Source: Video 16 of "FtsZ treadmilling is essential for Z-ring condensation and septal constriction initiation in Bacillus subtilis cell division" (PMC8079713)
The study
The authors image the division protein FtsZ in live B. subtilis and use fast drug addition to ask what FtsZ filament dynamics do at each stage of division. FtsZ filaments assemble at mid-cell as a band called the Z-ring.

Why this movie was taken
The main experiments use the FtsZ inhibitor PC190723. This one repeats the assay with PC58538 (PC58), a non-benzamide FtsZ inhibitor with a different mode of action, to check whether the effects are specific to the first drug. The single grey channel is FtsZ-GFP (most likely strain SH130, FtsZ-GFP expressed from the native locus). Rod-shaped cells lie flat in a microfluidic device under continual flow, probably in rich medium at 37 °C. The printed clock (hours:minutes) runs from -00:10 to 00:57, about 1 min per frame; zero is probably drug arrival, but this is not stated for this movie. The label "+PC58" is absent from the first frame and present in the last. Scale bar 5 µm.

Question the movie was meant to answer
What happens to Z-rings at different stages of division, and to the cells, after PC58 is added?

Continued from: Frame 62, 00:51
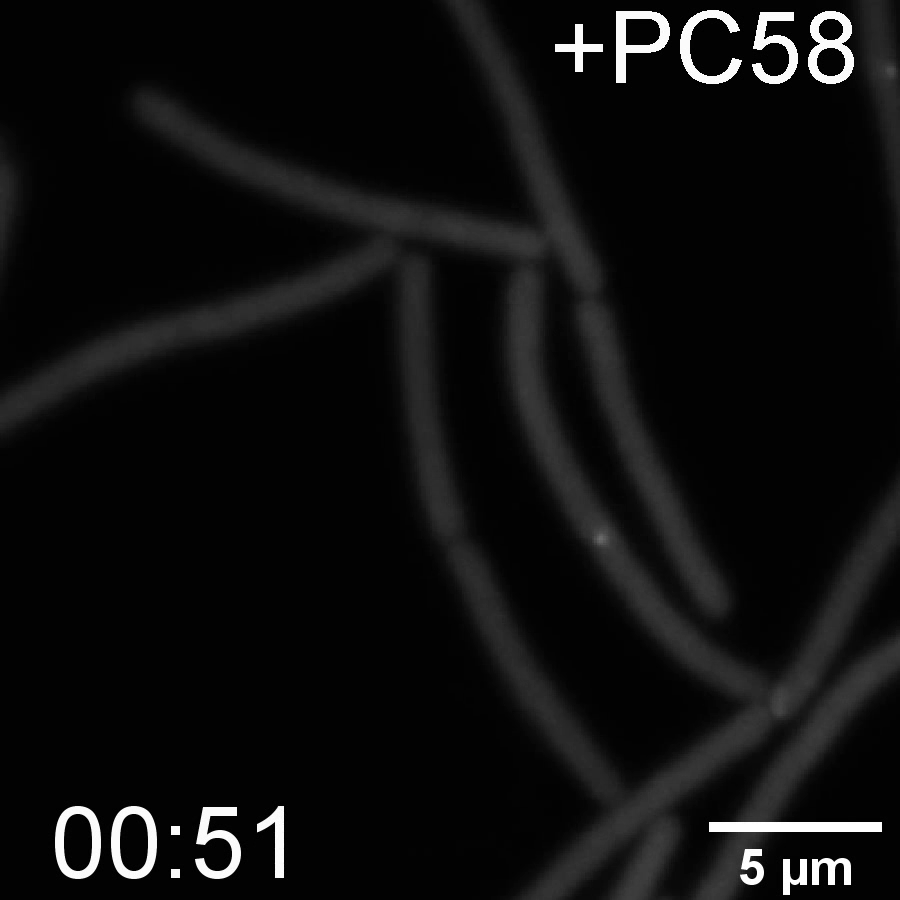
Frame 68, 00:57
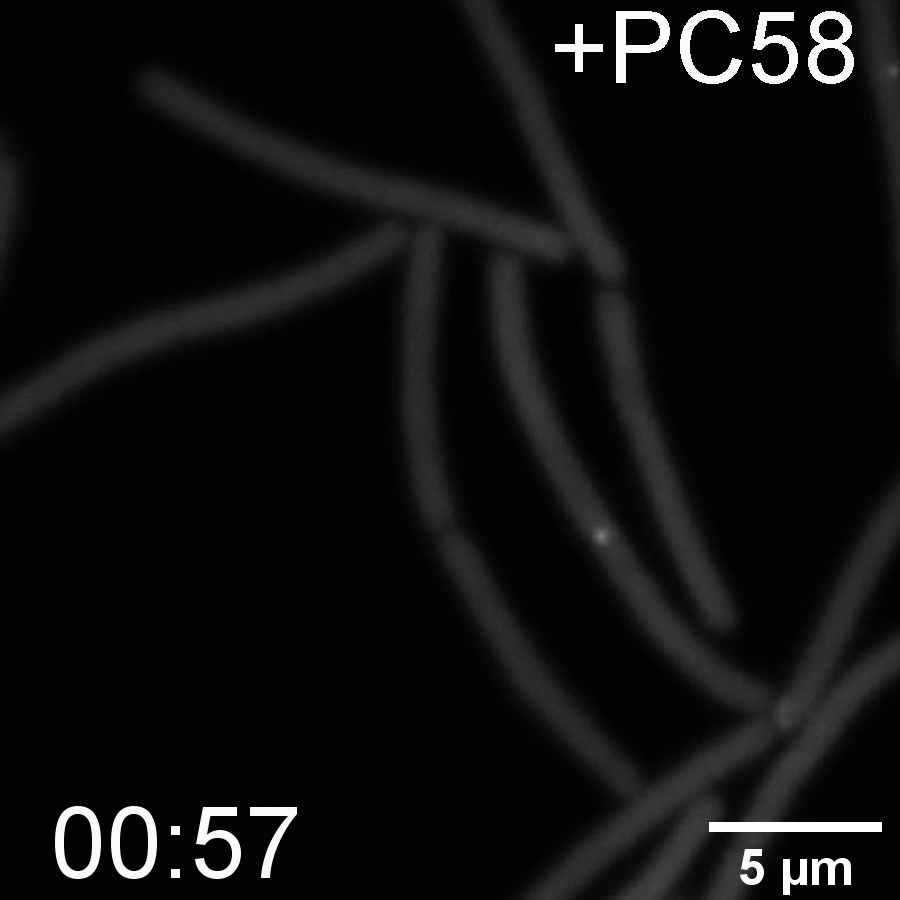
Growth and the last stages of separation continue after nearly an hour of PC58, while Z-ring assembly stays off. In the descending pair, the dark notch persists at the same depth and the two halves meet at a sharper angle, strengthening the reading that hydrolases are splitting a septum completed in drug. The long chain's halves also fold more sharply, with the ring remnant still at a pole. The horizontal cell is gently bent near its former ring but shows no lasting seam, so separation there is not established.

The V's left-arm daughters slide further past each other, their poles now clearly offset, so they are no longer held end to end. As the cluster-bearing cell is freed, it straightens and reaches about 15 µm. Its FtsZ-GFP cluster remains a compact point with no band or pinch, and the other measurable cells also lengthen by about 5%.

PC58 thus fits a stage-dependent requirement: loose or newly condensed bands can be lost, whereas constricting rings close. Treadmilling itself is not resolved here, and the timing of wall completion remains inferred.

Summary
FtsZ filaments first condense into a tight mid-cell ring, which then recruits septal wall synthesis and constricts. Hydrolases later split the septum. In other work, condensation depends on treadmilling.

At -00:10 these chains carried rings of all ages. Before drug, loose bands tightened while the most advanced rings shrank. Between -00:02 and 00:00 several advanced rings lost half or more of their FtsZ together, while the cytoplasmic FtsZ-GFP rose by about a fifth and stayed up, so filaments probably released subunits as PC58 arrived. Under PC58, three condensed rings still closed: the descending cell's shrank to a spot by 00:08 and was nearly gone by 00:13, while the horizontal cell's and the rightmost chain's reached points by 00:24 and emptied by about 00:35–00:43. The V's left-arm band was tight at 00:02–00:04, then loosened at full width by 00:09–00:13 and was one off-centre spot by 00:24.

No new ring formed in the cells that could be followed, yet they kept elongating, one to about 15 µm. Septa from before or around drug arrival separated (left arm from 00:19–00:24, right arm and long chain by 00:43). The descending cell's septum, probably finished in drug, began splitting at about 00:45.

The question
The movie answers this partly. PC58 spares rings at or near constriction but disperses immature bands and prevents new ones, so cells become longer while old divisions finish. Frames 00:13 and 00:24 show it best: the horizontal and rightmost rings contract to points while the left-arm band breaks down without narrowing. Frames 00:43 and 00:57 show the lack of new rings and the late separations.

This fits a need for FtsZ dynamics early but not late. The two drugs look different: in the study's PC190723 movies bright FtsZ specks fill the cells at once, whereas here specks vanish into the cytoplasm. Yet a ring in one PC190723 movie also shrinks from a bar at 00:02 to a point by 00:17, which argues against a drug-specific effect. Depleting free FtsZ with ADEP gives the same split between early and progressed rings (PMC7921118). Limits are the few rings, uncertain arrival time, no untreated control here, and no visible treadmilling or wall marker.

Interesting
The commitment point may come before obvious narrowing, and tightness alone may not set it. At 00:04 the horizontal cell's ring and the left arm's band both spanned the full width and were about 0.4 µm along the cell axis, yet only the first closed. The horizontal ring had been condensed since before -00:10, while the left-arm band had only just settled. Enzyme recruitment could decide this. The rightmost chain's ring also looked young but closed, so age is not the whole answer. Confidence is low to moderate with so few rings. Imaging FtsZ with a septal synthase or wall label during drug addition would test it.

The left-arm band leaves a compact, off-centre FtsZ cluster from 00:24 to 00:57. It could be drug-stabilised filaments or an aggregate at a failed site. I am confident it persists, but not what it is. Photobleaching recovery and drug washout would show whether it exchanges and can reseed a ring.

Elongation slows. The V's arms double at a rate of roughly 20–25 minutes before drug, about 30–45 minutes between 00:00 and 00:13, and the cells that can be followed take nearer 60–70 minutes after 00:24. PC58 might affect growth indirectly, or light or medium might. Confidence is moderate for the slowing, low for its cause. Solvent-only, unilluminated and FtsZ-depleted controls would separate these.

